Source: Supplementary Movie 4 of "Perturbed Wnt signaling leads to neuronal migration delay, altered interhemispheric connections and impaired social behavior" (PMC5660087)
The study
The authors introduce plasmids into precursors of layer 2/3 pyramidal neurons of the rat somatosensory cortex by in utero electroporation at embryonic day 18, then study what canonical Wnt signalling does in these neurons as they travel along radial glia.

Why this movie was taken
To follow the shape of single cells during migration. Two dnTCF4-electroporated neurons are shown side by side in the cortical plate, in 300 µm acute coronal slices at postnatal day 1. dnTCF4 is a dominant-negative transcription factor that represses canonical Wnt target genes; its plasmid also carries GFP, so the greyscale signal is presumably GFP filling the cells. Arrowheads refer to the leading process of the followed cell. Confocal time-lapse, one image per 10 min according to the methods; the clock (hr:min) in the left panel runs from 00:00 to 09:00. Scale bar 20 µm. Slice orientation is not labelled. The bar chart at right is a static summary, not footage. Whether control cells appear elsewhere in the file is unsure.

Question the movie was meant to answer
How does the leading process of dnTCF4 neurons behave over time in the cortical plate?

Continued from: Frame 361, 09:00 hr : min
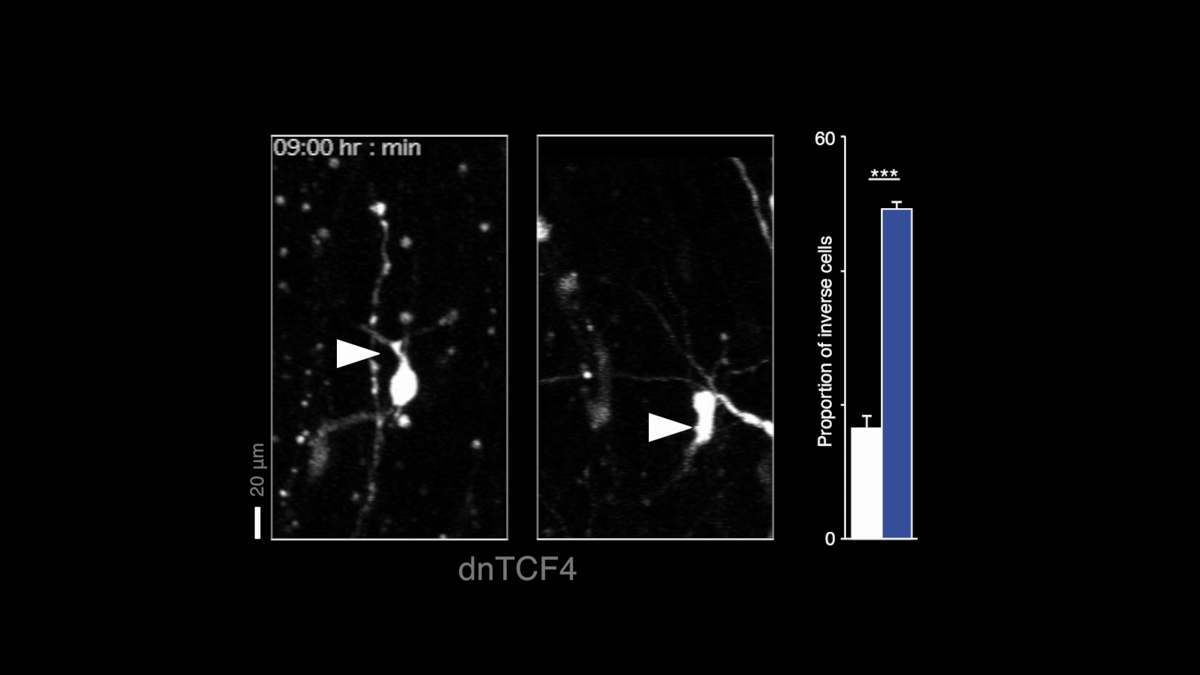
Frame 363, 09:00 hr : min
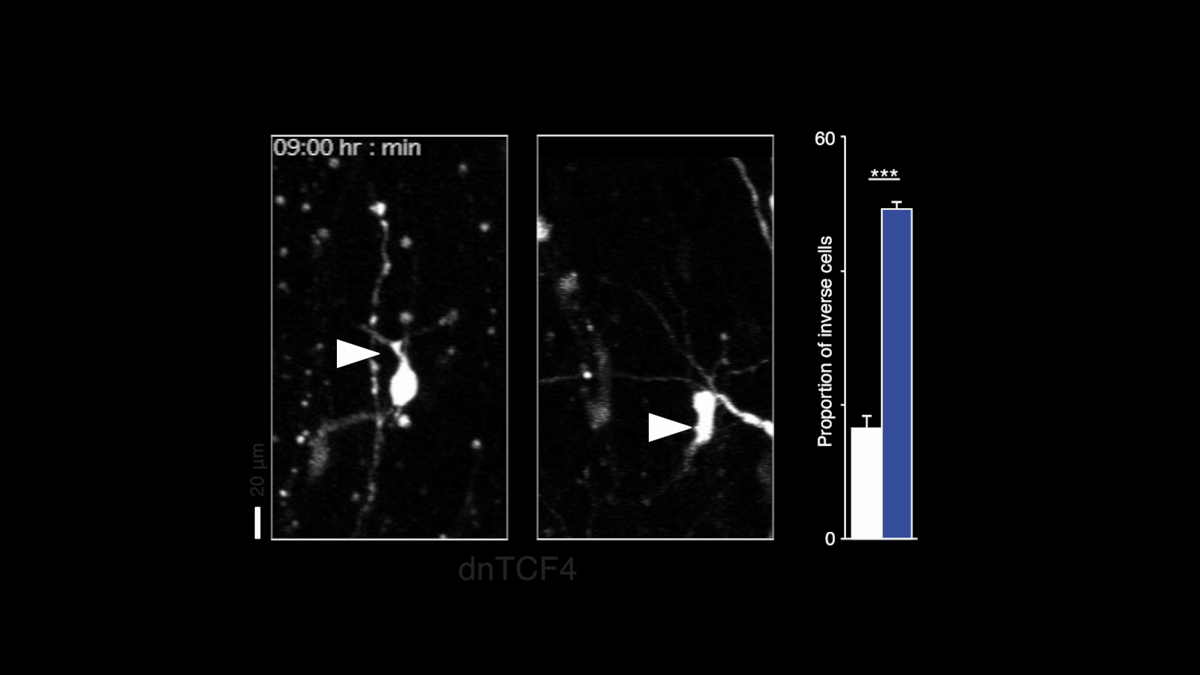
Neither neuron changes here: the clock stays at 09:00 and the cells are identical, so this is a held final image in which only labels fade. It adds no evidence about how long either polarity lasts.

The held image shows where each cell ended up. The left neuron has returned to its original pole, where a short neck forks into thin branches, while the thick process at the opposite pole is gone and the strand left there may be a passing neurite. The right neuron remains inverted, its thick cell body tapering into a dim basal arm. Both were able to grow processes, so the defect looks less like failed outgrowth than failure to keep one correctly directed process dominant. Repressed TCF target genes probably weaken that stability, but GFP shows only shape, and two chosen cells without a control filmed alongside cannot establish cause. The chart's higher proportion of inverse cells, presumably with dnTCF4, carries the population-level argument.

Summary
A layer 2/3 neuron normally migrates by extending one leading process along radial glia and drawing its nucleus and soma in behind. Both dnTCF4 neurons, with Wnt target genes presumably repressed, begin bipolar with one dominant process (00:00). The left neuron puts out an opposite process from about 00:10 to 00:20, and by 02:30 that process dominates. From about 04:50 its original pole sprouts a vigorous new branch; both poles compete at 07:50, and from 08:00 the opposite process has lost its thick neck while the original pole leads. The right neuron inverts once: a new opposite process takes off after 03:10 and is favoured by 04:20. The old process fades, and cell body material fills the new pole by 06:40.

The left soma stays in place. The right soma advances about 10 µm toward its side-branch point, mostly by 01:30, and from about 04:30 the cell body extends back a similar distance. Neither neuron makes sustained progress.

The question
The movie answers partly. In both dnTCF4 neurons the leading process fails to stay dominant: it thins while the opposite pole builds a replacement, over about two hours on the left (00:10–02:30) and about one hour, later, on the right (03:10–04:20). The outcomes differ, with the left neuron switching back (07:10–08:00) and the right staying inverted to the end, though its new process dims. The frames at 00:00, 02:30, 04:20, 07:50 and 09:00 show this clearly. They cannot show that dnTCF4 causes it, because there are two selected cells and this file films no control. In a companion movie of the same study, a control neuron kept one leading process and advanced over 7.5 hours, but that is also one selected cell. The chart (roughly 16% versus 49% inverse cells; control and dnTCF4, going by the labelled bars of another companion movie) supports the link.

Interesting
The left neuron's poles alternate while its soma holds still, so process dominance may be separable from nuclear movement. I am confident of the switching, less so of the reason. Imaging centrosome and microtubule-tip markers, in control, dnTCF4 and β-catenin-rescued cells, would show whether the cytoskeleton reorients first.

The right neuron's cell body steps forward (00:10–01:30), then spreads backward into its new pole (04:30–07:50). The widest part of the soma barely moves during the backward spread, so this could be cytoplasm filling the new pole or the start of a reversed nuclear translocation. My confidence in the nuclear reading is low; a nuclear label and a fixed tissue reference would decide.

New processes arise beside foreign neurites: the left one grows out along a beaded strand (00:20–02:30), and other neurites pass near the right soma (04:20, 07:50). Contact might guide or stabilise a new pole, but this is a guess and overlap in depth could explain it. Two-colour sparse labelling with volumetric imaging, then laser cutting of the neighbour, would test it.

